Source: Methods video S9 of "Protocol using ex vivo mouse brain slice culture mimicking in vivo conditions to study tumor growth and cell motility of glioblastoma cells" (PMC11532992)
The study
The authors describe a method in which fluorescently labelled human glioblastoma cells, mixed with extracellular matrix gel, are injected into the cortex of 400 µm coronal mouse brain slices. The slices are kept alive on transwell membranes for up to about ten days, to study tumour growth and cell motility.

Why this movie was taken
It belongs to a set in which different tumour cell lines are filmed in the same way so that single cells can be tracked. Green is the fluorescent label of the tumour cells (GFP in this protocol); the mouse tissue is not labelled. Single panel, IncuCyte live imaging. The exact line is not named and no treatment is stated. The protocol generally images every 2 h for 24 h with a 4x objective, but the interval and magnification of this 25-frame file are not given. No clock or scale bar is printed.

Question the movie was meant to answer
Do the labelled tumour cells move over time in the brain slice culture, and if so, how and where?

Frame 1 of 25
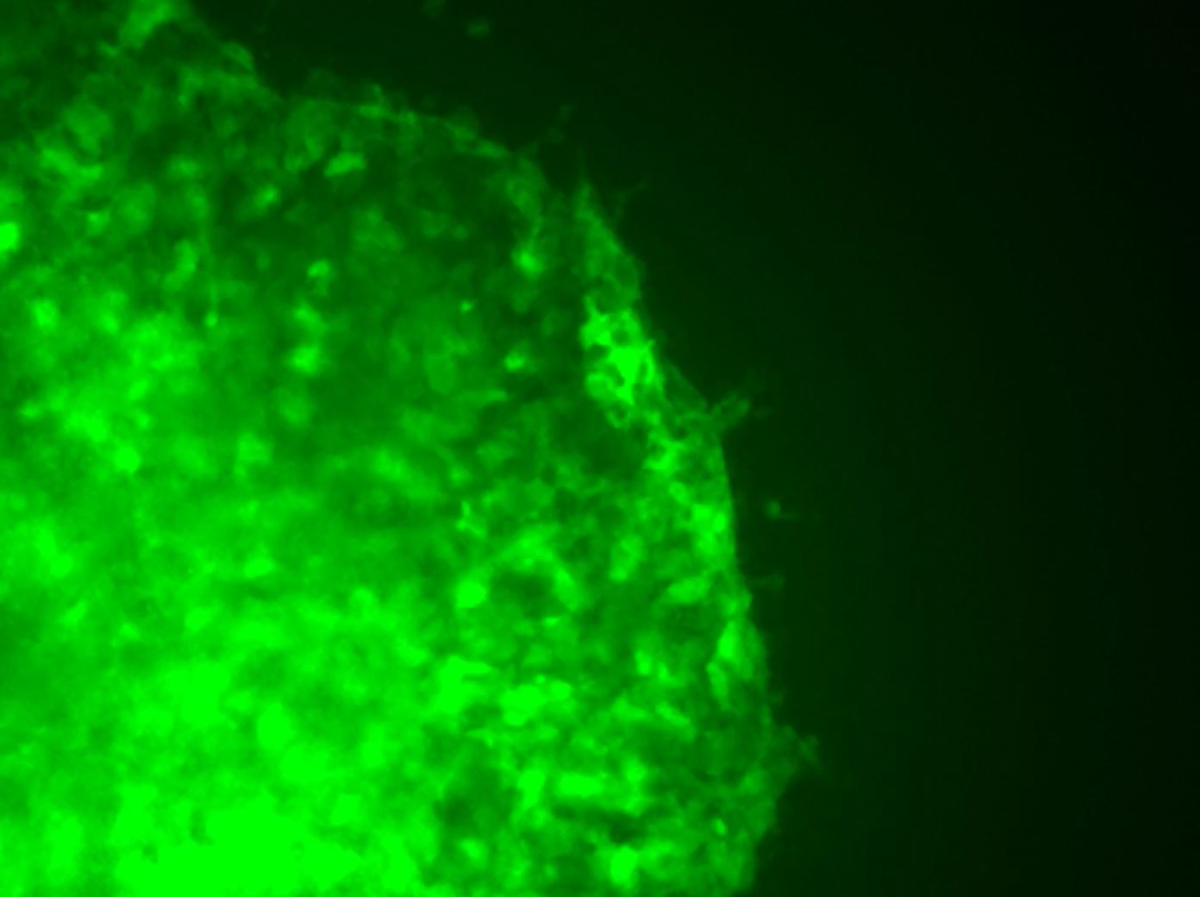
Human glioblastoma cells carrying GFP have formed a dense colony in a living mouse brain slice, where they were injected into the cortex with matrix gel. The slice sits at the air-medium interface on a porous membrane, so medium feeds it from below, but there is no blood flow. Glioblastoma cells in brain typically invade by extending a thin leading process, gripping matrix, vessels or fibre tracts, and pulling the cell body forward with actomyosin. The film tests whether these cells do so here, as single cells or as a moving front.

At the start the tumour is a compact, multilayered mass: GFP merges into a haze in its core, probably because cells are stacked there, while individual rounded, polygonal and elongated bodies stand out nearer the rim. The margin is mostly smooth and continuous, suggesting that cells there hold to each other or to the gel, and one stretch of rim is packed with especially bright cells. Short, fine protrusions already reach outward at several points, and a few small GFP-positive bodies lie just beyond, so some cells are probably probing or have left. The dark surroundings may be unlabelled brain or bare membrane; GFP alone cannot tell. One frame cannot show movement.

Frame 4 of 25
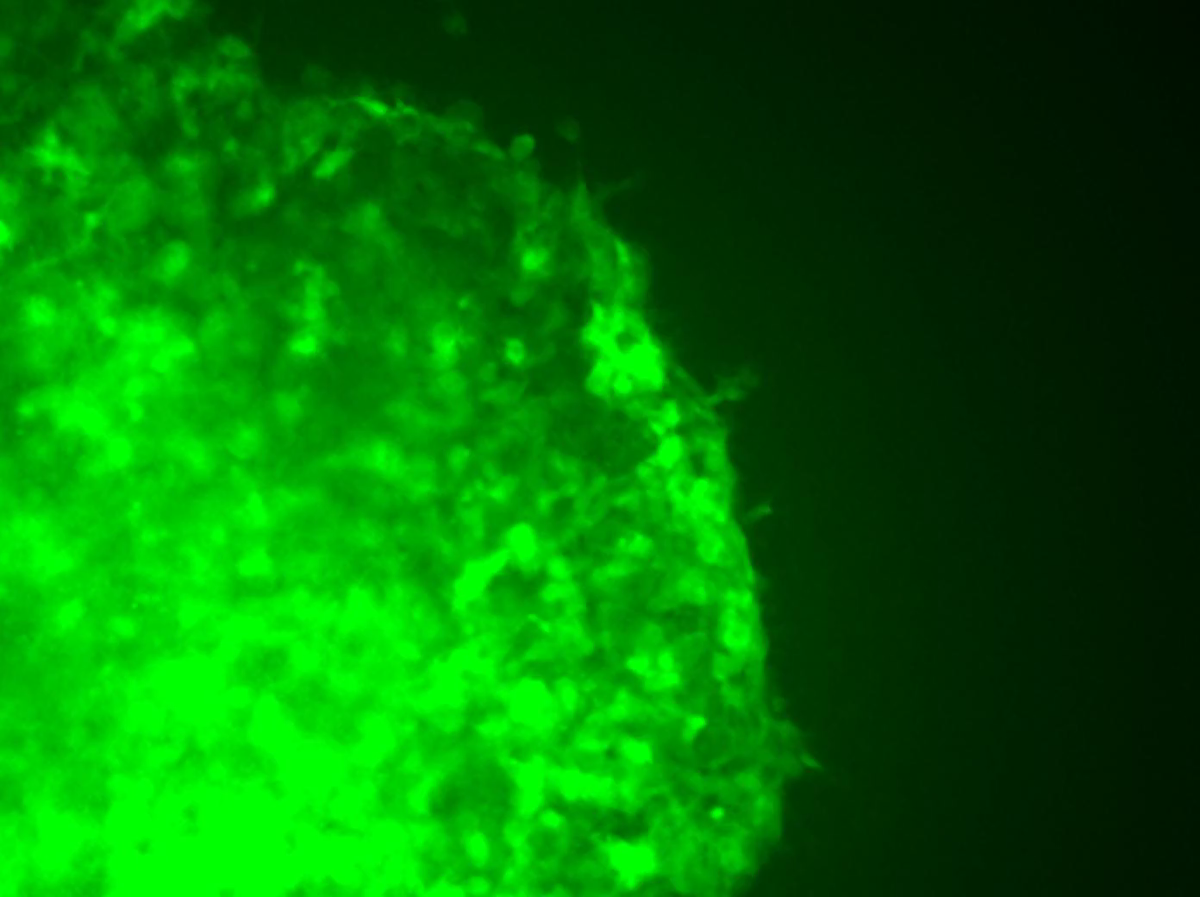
The tumour cells are moving, but mostly by rearranging inside the colony rather than leaving it. Along the rim, the lacy group below the brightest cluster resolves into compact, rounded bodies. Deeper in, GFP-rich cells spread along an arc around a darker gap, and by now a rounded body sits at its crest. The gap may be a cell-poor pocket or a structure such as a vessel that they follow; the unlabelled tissue cannot tell us.

Probing is reversible: a small cell outside the flank first holds a fine process outward, then the process disappears and the cell lies nearer the margin, while a neighbouring protrusion fades. Such extension and withdrawal fits actin-driven testing without lasting grip. Another outlying cell drifts steadily along the colony, while the main spikes stay put, so the whole slice is not simply sliding. The front fills out by only about a third of a cell width along the flank. The core looks richer in GFP, but the cell-free surroundings brighten by a similar step, so the rise reflects the imaging rather than crowding or reporter build-up.

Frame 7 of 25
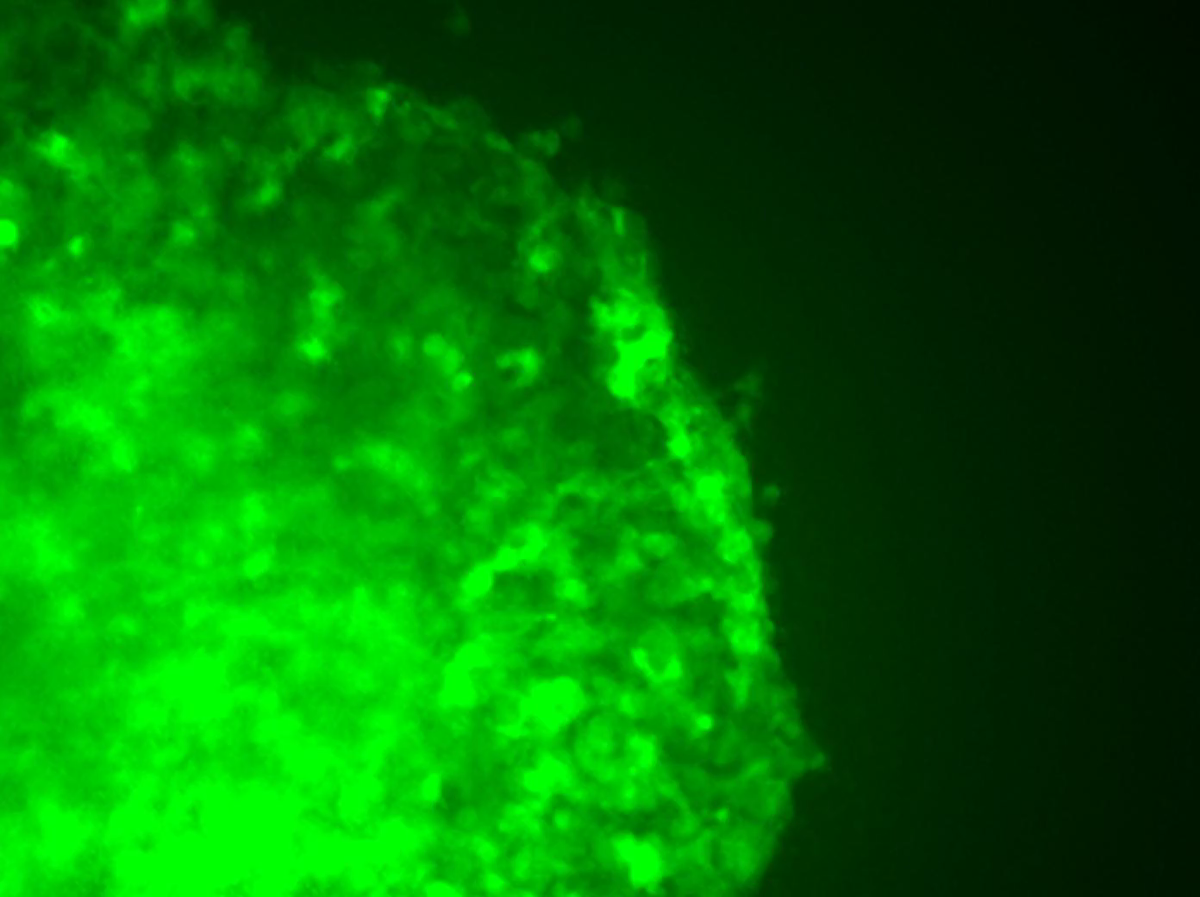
The tumour margin is now advancing as a continuous sheet. Its bulging flank has moved outward by roughly half a cell width relative to the deep cells, which themselves shift far less. That gradient suggests the colony is spreading, perhaps pushed by crowding inside and pulled by cells gripping at the rim; a small shift shared by the whole slice adds little to it.

Single cells still probe without committing. The fine spike on the upper shoulder disappears, the branched protrusion on the flank thins to faint, separate bodies, and the small cell below it loses its process and rounds up. One cell on the upper rim does step outward, steadily, to sit beside an outlying cell.

Inside, cells keep changing shape: the round cell at the arc's crest loses its compact form and blends along the arc, and the brightest rim cluster closes much of its central gap. Elsewhere, GFP forms new cups around dark centres, probably cells curving around unlabelled cells or spaces, although large vacuoles would look similar.

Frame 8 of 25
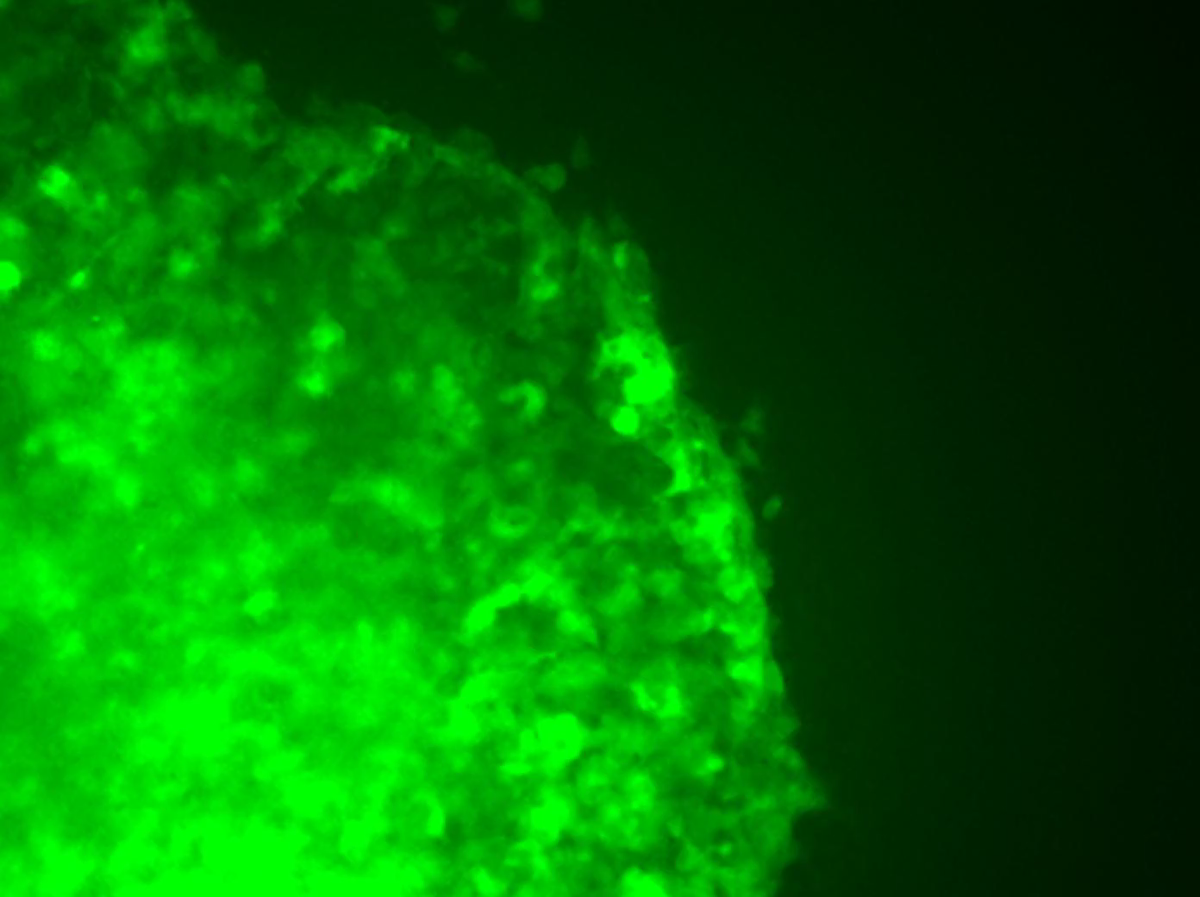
The colony makes little outward advance in this interval. Deep cells, rim and outlying cells all jump together by about one and a half cell widths, so the slice or field moved as a unit. The jump runs along the flank rather than outward and happens in a single step, so it cannot explain the flank's earlier advance past nearly fixed deep cells.

Relative to their neighbours, single cells are still remodelling. At the brightest rim cluster, a lobe that had been continuous with its neighbours is now a separate, compact sphere. It has barely moved relative to the colony, so it has probably loosened its contacts and rounded up under cortical tension; rounding before division or death would look alike. Just below, a rim cell draws into an angular, pointed form along the dark pocket, as if spread under tension between attachment points. Deeper in, two rounded bodies lose their outlines, and a cup-shaped cell opens into a hook.

Outside the flank, the small rounded cell elongates and slides along the margin, so it remains motile without heading outward.

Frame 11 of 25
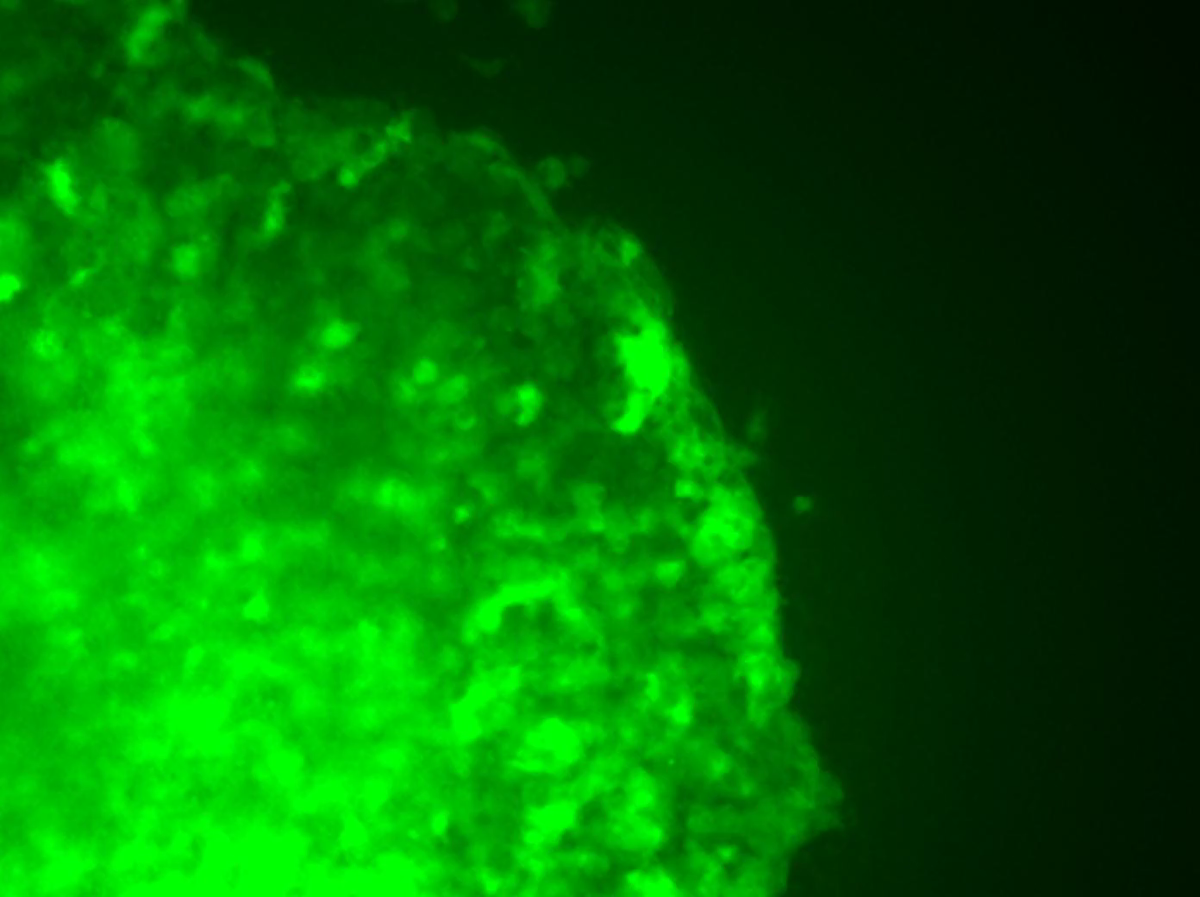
The tumour margin keeps spreading: its flank and lower corner move outward by roughly half to one cell width, while deep cells stay nearly in place. Whole-slice drift cannot explain that difference, so the front is probably pushed by crowding, pulled by gripping rim cells, or both. Below the brightest cluster, thin, elongated cells outline a smooth outer edge, as if stretched along the boundary under tension.

The small cell beyond the flank, which had been sliding along the margin, rounds up and now moves steadily away, by more than a cell width and faster than the rim behind it. With no leading process visible, it may be crawling with short protrusions or being carried.

The compact sphere beside the brightest cluster rejoins it early as a tail, with no visible division or death, so its rounding was probably temporary. The cluster also draws in its inner arms, while the angular cell below loses its pointed shape and smaller, separate bodies occupy its place, consistent with released attachments.

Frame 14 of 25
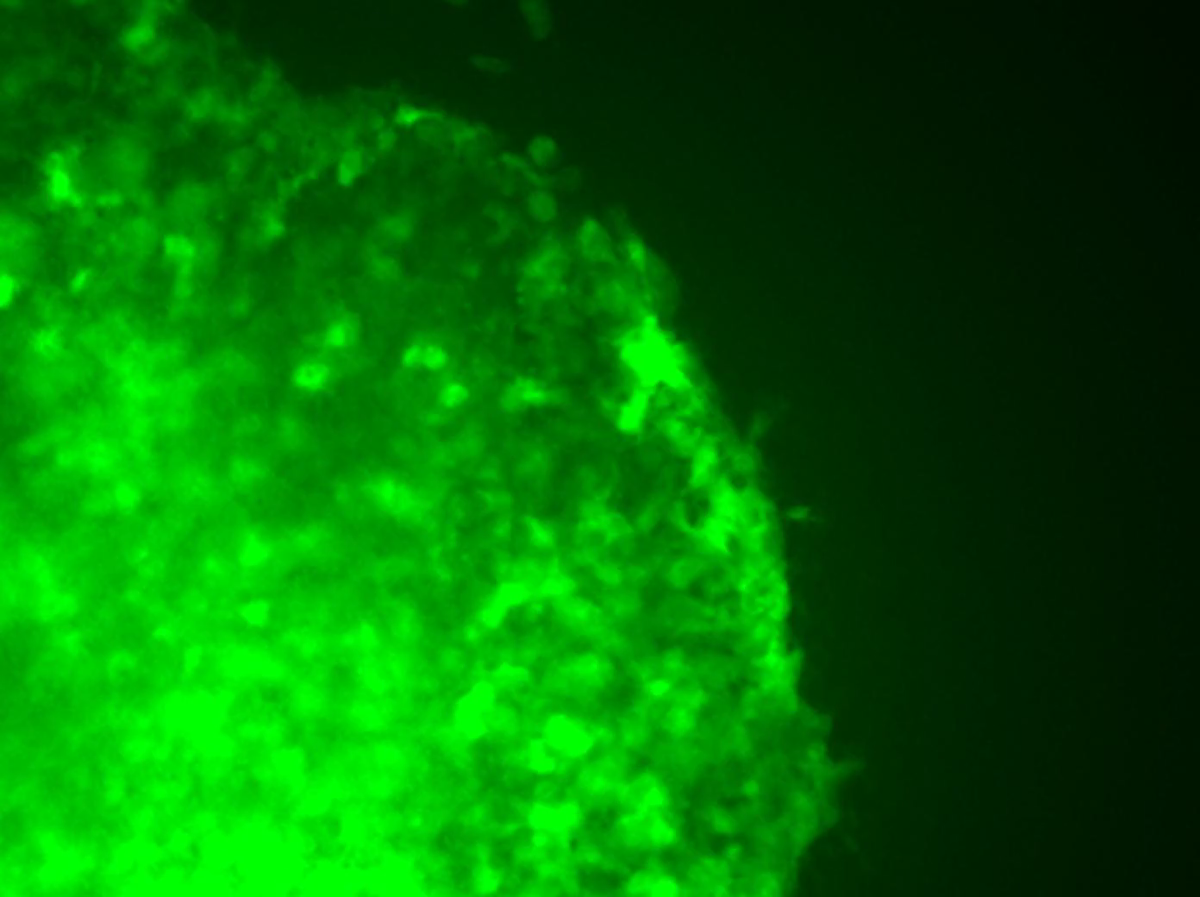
Rim cells at the lower corner turn to active probing, while the front still creeps outward. The corner, one blunt point before, now carries several short spikes, and faint GFP-positive flecks lie just beyond it. Yet the corner gains little ground, while the flank and the upper rim each gain about half a cell width past nearly fixed deep cells, so spikes do not mark where the front moves fastest, and pushing or pulling remains open.

The small cell beyond the flank halts. It quickly elongates and sends a fine process away from the tumour, yet its body stays put as the margin closes on it. Probably it is anchored and testing what lies ahead. Beyond the upper rim, an outlying cell draws out, appears as two separate bodies for two frames, then as one elongated body between them. It probably stretched until its middle became too thin to see; division followed by renewed contact would look similar.

On the upper shoulder, the long strand of stretched cells breaks up, and rounded bodies take its place, probably through lost tension or adhesion. Inside, the deep arc's far limb fades as those cells disperse or leave focus, which weakens my suggestion that they follow a vessel. Near the rim, GFP-rich cells curl around a dark centre.

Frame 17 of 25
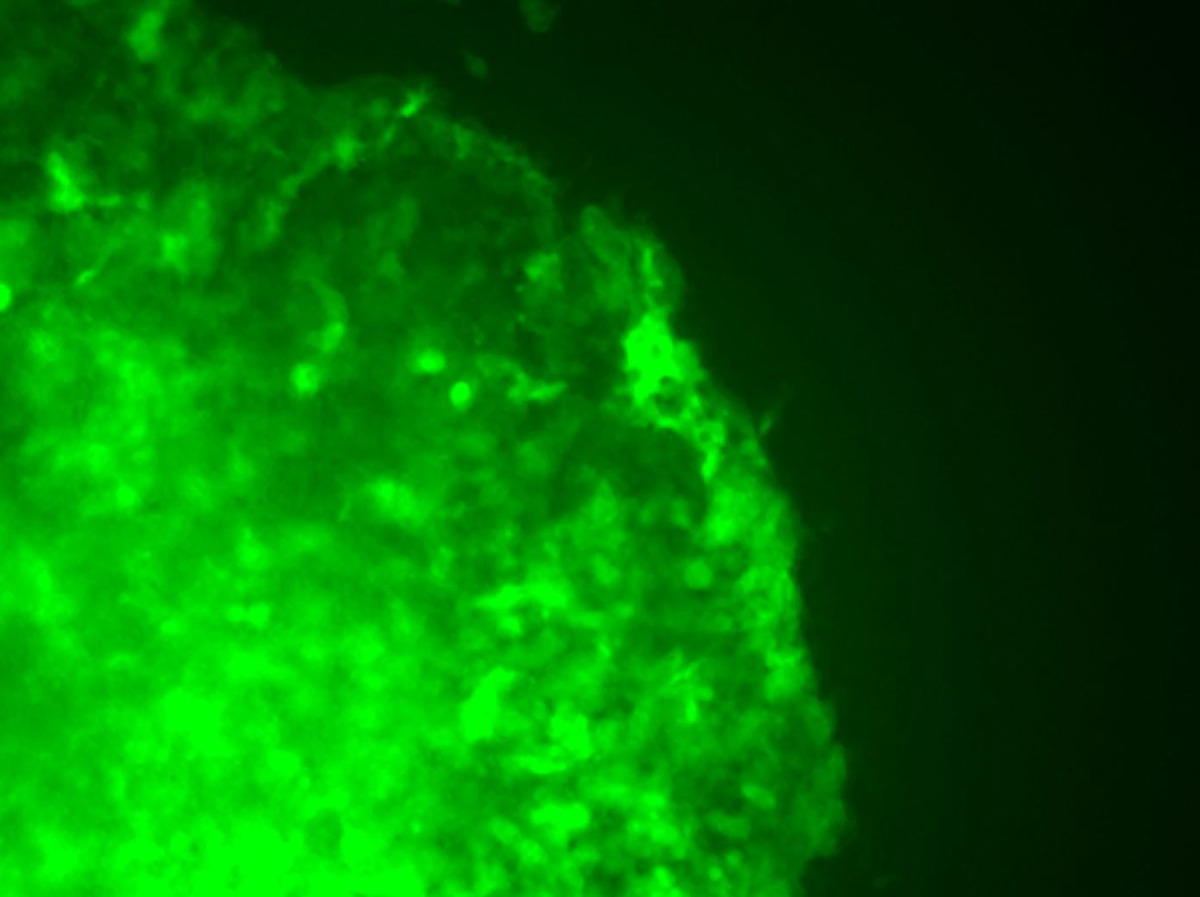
The front advances another half cell width or so along the flank, and the upper rim also moves out, while deep cells barely shift. It does this partly by catching up with its outposts. The small cell beyond the flank stays almost in place until the rim touches it, then is no longer distinct, so it was probably reabsorbed, though it may have left focus. The lower corner's longest spike also disappears as the rim fills in.

One small body does the opposite. A faint spindle just off the lower corner separates from the margin and jumps about two cell widths outward and along it, changing shape as it goes, so it is probably a small tumour cell or a cell fragment moving alone.

On the upper shoulder, the stretched strand re-forms at once, and the rounded bodies beside it vanish, including the cell that had stepped outward; they have probably respread into the rim. The deep arc does not recover its far limb and shrinks to a short bar.

Inside, adhesions seem to be reshuffling. The ring of cells near the rim opens into the dark pocket, while a new ring forms at the base of the brightest cluster. A deeper body puts out several spiky processes, and another cell nearby becomes compact and round.

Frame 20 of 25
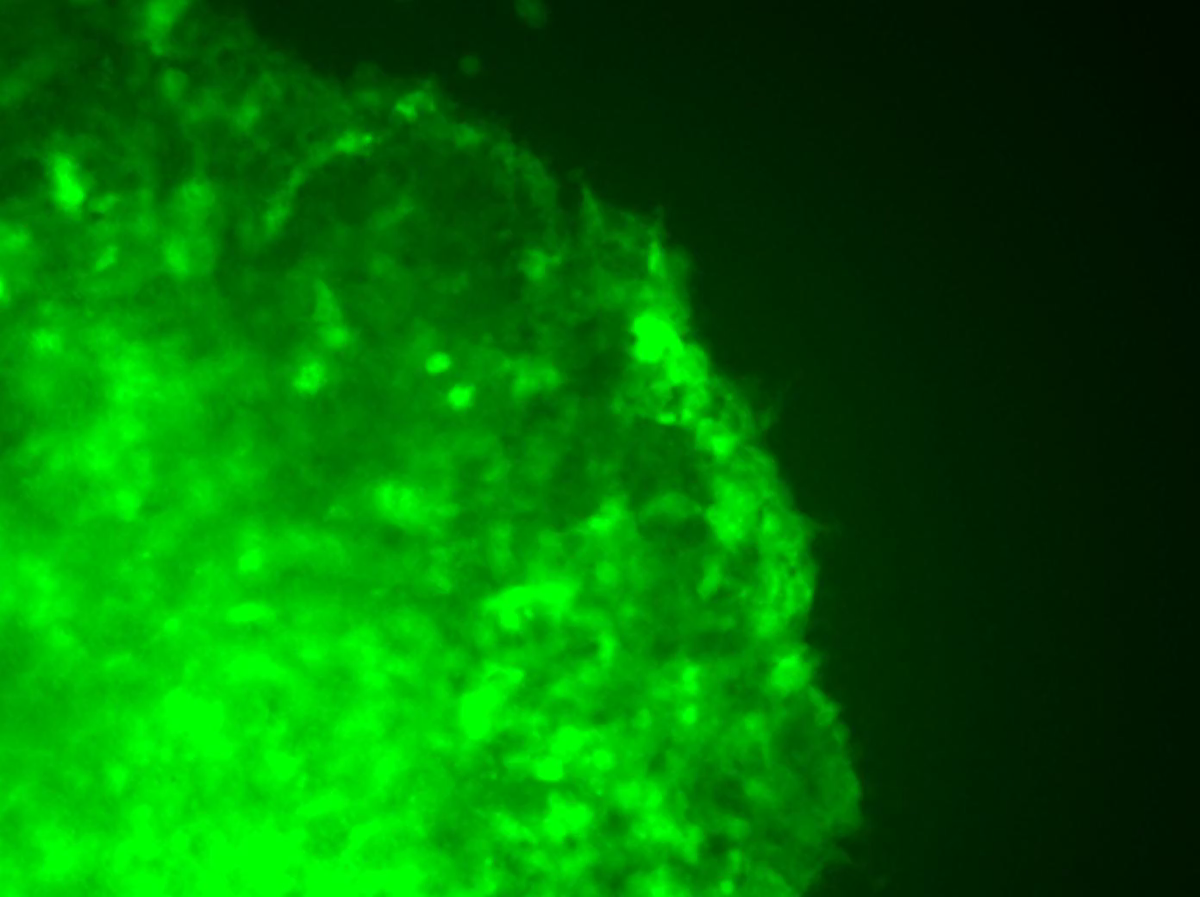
The front keeps gaining about half a cell width along the flank and lower corner while deep cells hold position, so this is again spreading, not slice drift. A pointed protrusion leads at the lower corner early, then disappears as the margin rounds out and fills forward, repeating the probe-then-fill pattern. A finer spike now reaches from the flank, and the rounded cells on the upper shoulder become pointed, probably through new protrusion and tension between attachments. The faint body that had left the lower corner stays in place, rounded or angular, while the margin advances toward it, so its excursion has stopped. No other cell breaks away.

Behind the rim, contacts keep turning over. The ring below the brightest cluster first widens, then breaks up as rounded bodies line the margin, so it was a temporary arrangement. A compact cell inside the flank becomes sharply round, then dims and turns angular; with no daughters visible, it probably rounded and respread, although focus may contribute. The spiky deeper body loses its processes, while a new arch of GFP-rich material spans the dark pocket, perhaps cells bridging a cell-poor space.

